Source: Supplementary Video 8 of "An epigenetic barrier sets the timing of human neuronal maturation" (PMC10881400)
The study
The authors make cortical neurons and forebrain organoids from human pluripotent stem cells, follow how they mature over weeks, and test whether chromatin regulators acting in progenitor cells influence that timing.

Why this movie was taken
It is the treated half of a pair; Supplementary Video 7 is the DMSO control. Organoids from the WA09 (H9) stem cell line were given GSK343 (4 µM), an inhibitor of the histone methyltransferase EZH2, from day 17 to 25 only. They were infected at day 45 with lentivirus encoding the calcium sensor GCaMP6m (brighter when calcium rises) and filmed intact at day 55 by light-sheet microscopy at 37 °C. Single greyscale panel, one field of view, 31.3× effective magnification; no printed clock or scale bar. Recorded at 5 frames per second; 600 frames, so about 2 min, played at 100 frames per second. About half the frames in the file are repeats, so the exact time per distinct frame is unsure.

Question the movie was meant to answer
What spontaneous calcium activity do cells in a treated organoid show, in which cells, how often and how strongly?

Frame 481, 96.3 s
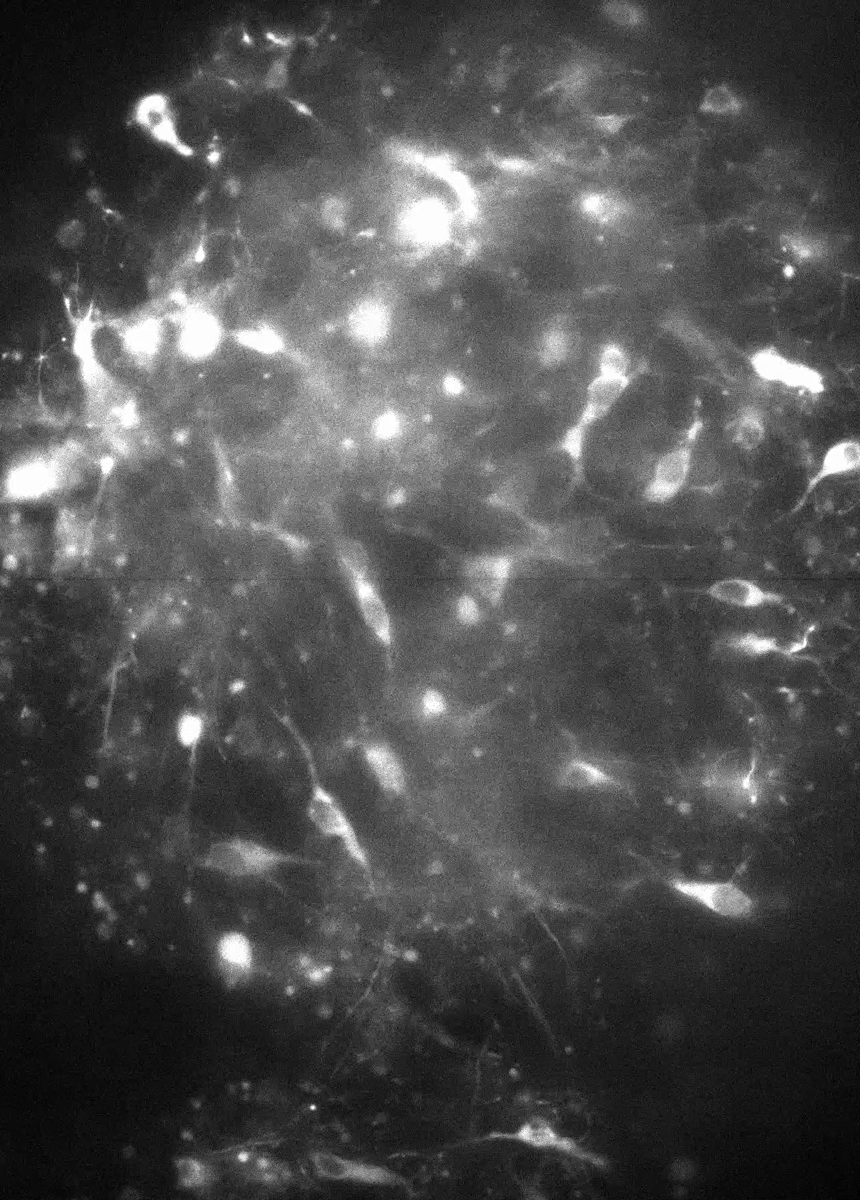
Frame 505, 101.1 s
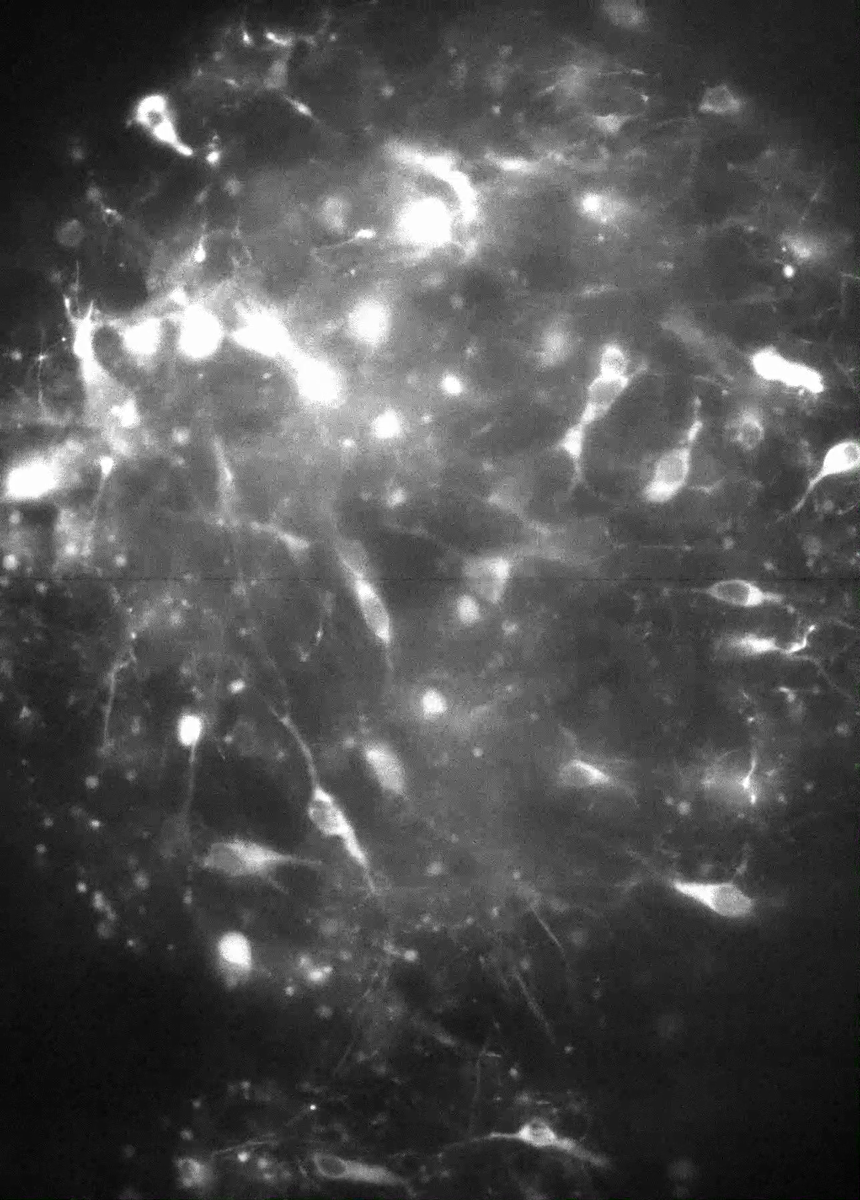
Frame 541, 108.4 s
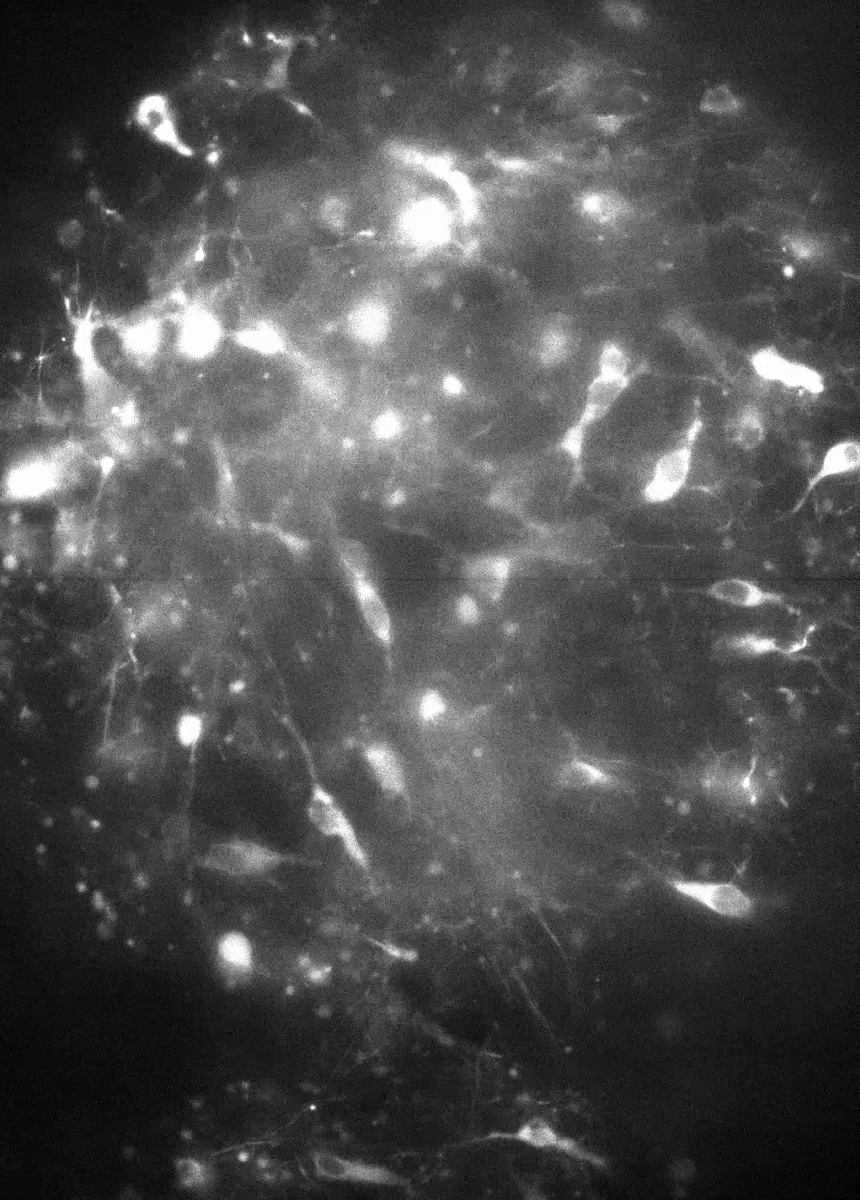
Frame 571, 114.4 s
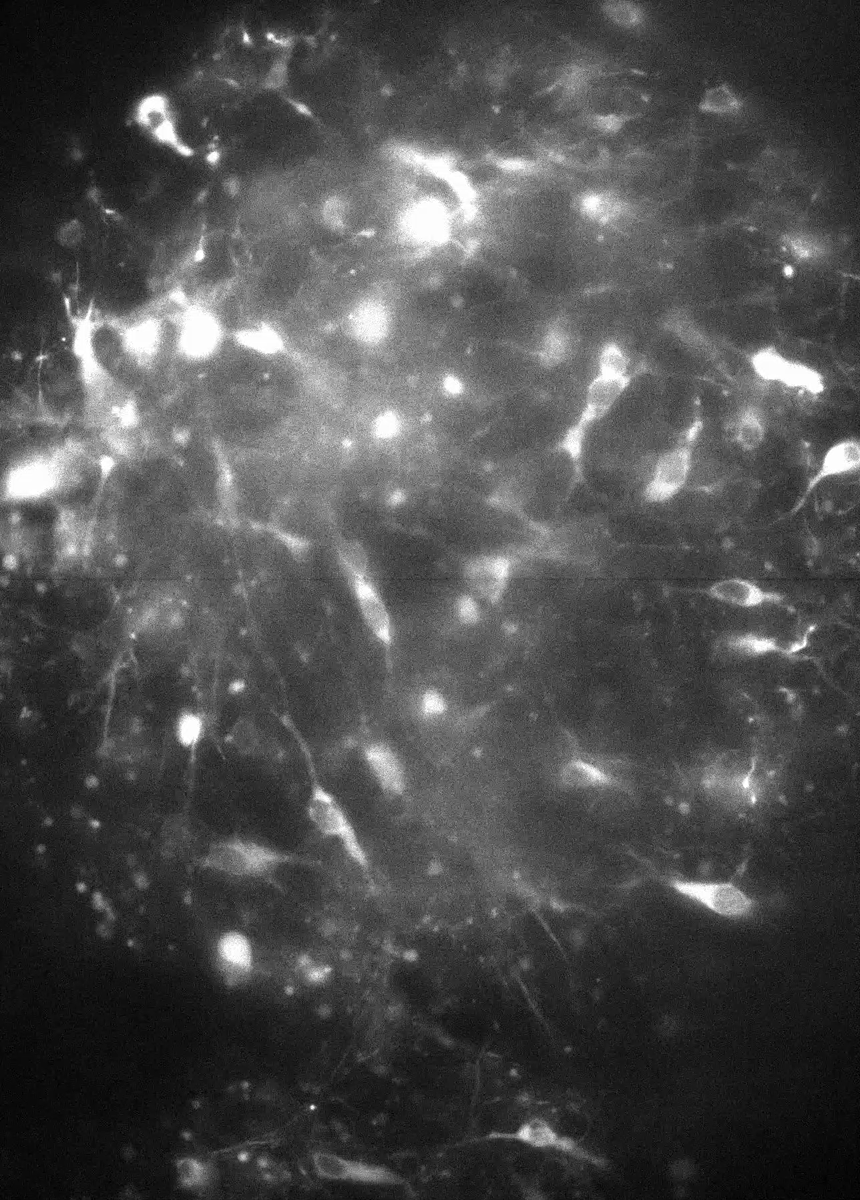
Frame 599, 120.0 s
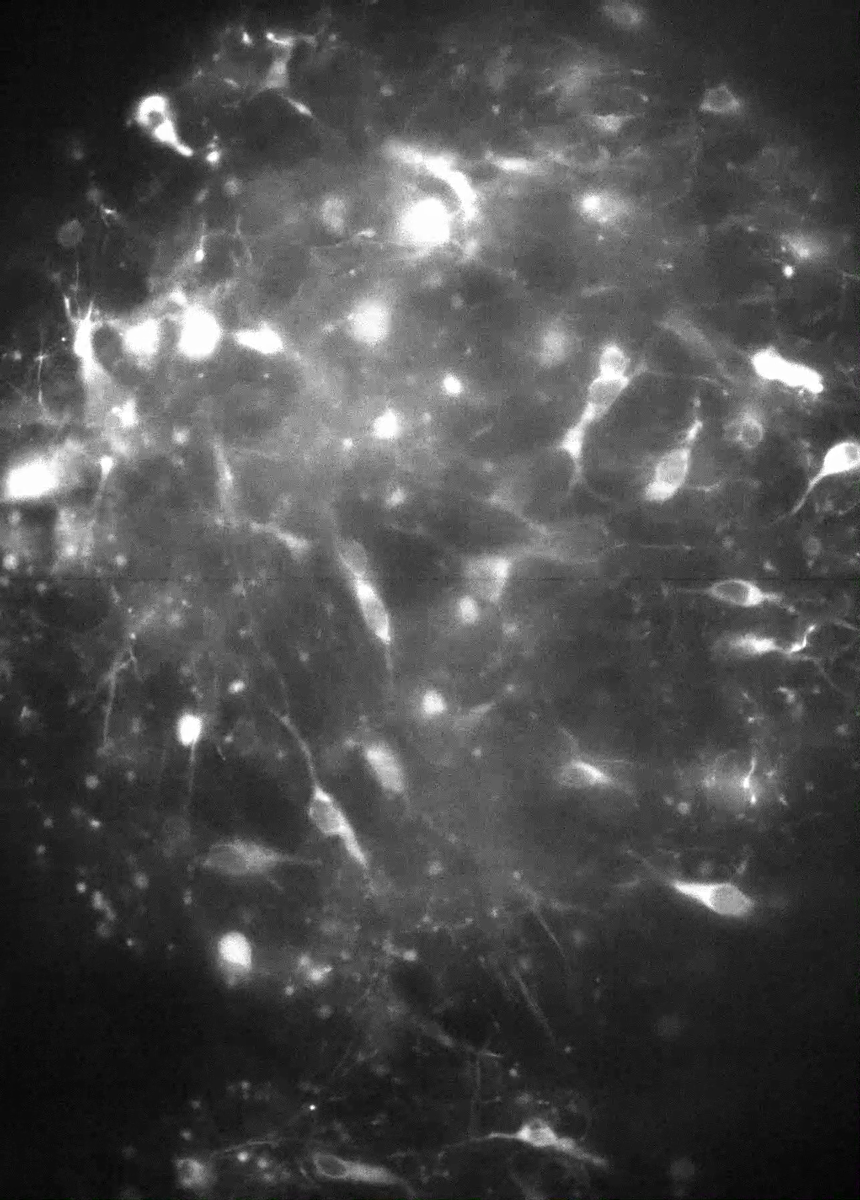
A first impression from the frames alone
A near-invisible neuron fires one saturating event lasting many seconds. The cell is barely visible before about 99 s, jumps to saturation with its process, stays there to about 104.6 s and recovers by about 111-112 s. It is the largest noted event and its only one in 2 min. A plateau potential, prolonged burst or large store release would fit; a pathological calcium load is less likely because it recovers. Cells like this would be missed when choosing regions from resting brightness.

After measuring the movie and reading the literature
A dim cell's single long calcium surge
In a treated human brain organoid, one cell that could barely be seen at rest lit up once in two minutes, stayed at its peak for about three and a half seconds and then faded back over about ten.

Cause and cell type are untested: the movie has no voltage, blocker or marker. What is seen is one event in one cell, in one of two organoid movies.

The event is real. A cell beside the crowded left cluster, about 16 grey levels above its surround at rest, brightens at frames 497-499 with a thick process and reaches the display ceiling. The tissue shifts by at most 0.1 px and neighbours stay sharp, so it did not enter the light sheet. The body has its own peak 70 px from the always-saturated neighbour, which therefore is not the sole source. It may still take part: light on its far side rises just as early.

The main doubt was clipping. The cell's blurred rim, which never clips, rises within about 1 s, stays above 90% for 18 frames and above half for 27, then decays over about 20 frames. At 5 frames per second that is 3.6 s, 5.4 s and 4 s. The rim of another clipped cell, firing briefly, shows no such hold. Saturation of the sensor itself remains possible.

The cell had no other detected event in 2 min. Among 238 detected components it alone is both at least 25 frames wide and at least 50 blocks in area; two smaller ones are longer. In the DMSO organoid 0 of 15 events reach 20 frames, but that field is dimmer. It does contain 3 dim components with one brief event each, so dim, rarely active spots are not special to treatment. Two of three 2D movies, one untreated d40 and one d70, contain multi-second holds, in cells that fire repeatedly.

I favour a neuron held depolarised or firing densely for seconds (inference, about 60%). Onset within 0.7 frame across the cell fits, but blur and 5 frames/s make that weak. A glial cell is a serious rival (about 25%): treatment brings GFAP+ cells early, and rat astrocyte events last about 3 s.

The paper gives amplitude and frequency from somatic regions; Fig. 4m,n shows no duration, and I found no mention of dim cells in what I read. Whether the authors missed this cell is unknown. The warning about resting brightness is already in print. The nearest paper opened shows plateau depolarisations behind large calcium signals in cultured cortical neurons, mean half-width 0.36 s. What remains new is a single longer example in an intact human organoid, of low interest until repeated.

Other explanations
1. Sensor saturation over a shorter, very large calcium load: flat top and slow tail fit; a tail fitted back to frame 502 overshoots 1.6-2.0 times in the well unclipped pixels. About 35%, compatible with the main explanation.
2. Astrocyte or radial glia: for, thick process, one slow event, early GFAP+ cells after EZH2i, rat astrocyte GCaMP6f somatic events 3.2 +/- 2 s at half height (PMC4397926); against, rise in about 1 s over the whole cell. About 25%.
3. Store release in a neuron: not excluded, no travelling onset resolved. About 10%.
4. Cell moved into the sheet: rejected (shift at most 0.1 px, neighbours unchanged).
5. Light from the adjoining saturated body: rejected as the sole source, because the body has its own separate peak about 70 px away. Timing does not help: the rim left of the neighbour rises as early (498.5) as the body rim (498.7). The neighbour is clipped throughout, so it may have taken part or belong to the same cell.
6. Damage or death: recovers within about 12 s; unlikely, under 5%, with only about 30 frames after recovery.
7. Joint event with others: a small dim spot at y 352, x 476 also has its single event, 23 frames wide, peaking at frame 505. It may be the same cell's process, scattered light or a linked cell; so 'isolated in time from all other cells' is not claimed.

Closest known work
Nearest: PMC11452489 (opened): plateau depolarisations with action potentials dominate large calcium signals in cultured cortical neurons. Same: large calcium events from sustained depolarisation. Differs: mean half-width 0.36 s, cultures, with electrophysiology.
PMC11630621 (opened): plateau potentials with several seconds of firing in rat prefrontal layer 2/3 cells; differs in needing cholinergic or mGluR drive.
PMC4397926 (opened): low baseline GCaMP hinders finding expressing cells; astrocyte events of 2-4 s. Same: the selection-bias point and the glial rival. Differs: rat.
PMC6739638 (opened): calcium transients in neurons from human cerebral organoids; no single isolated plateau in the passages read.
PMC4877528 (opened): review; ventricular-zone radial-glia calcium transients come from stores.
PMC13099384 (opened, no matching passage).
Left as new: only one example, in an intact human organoid, from a nearly dark cell, lasting seconds. Calcium plateaus in immature hippocampal neurons are a lead from memory; one search did not find them.

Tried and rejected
Focus or drift: rejected. Flat top from display clipping alone: rejected; sensor saturation remains. Repeated frames: none identical, rise has no pairs; compression noise correlates at about 0.8, so subtle interpolation is not excluded.
Went against my reading: (a) a class of dim single-event cells: the automatic count finds 6 of 238 components dim and single in the treated organoid and 3 of 15 in DMSO, mostly brief (6-13 frames wide but for one of 23), and at contrast 22.5 this event narrowly missed that cut-off of 20; the claim of a class peculiar to treatment is dropped. (b) Onset order as proof that the neighbour is not involved: dropped, since its left rim starts as early. (c) Electrical spread from body to process: 0.5 frame or less, inconsistent between two measurements, not claimed. (d) A coincident small spot at x 476. (e) Two components are longer.
Slow build-up before onset: surround-subtracted trace drifts 16 to 21, but the raw body is flat at 180-182, so not claimed. One d70 long event was the printed clock. Event counts between treated and control fields: labelling and brightness differ, not used.

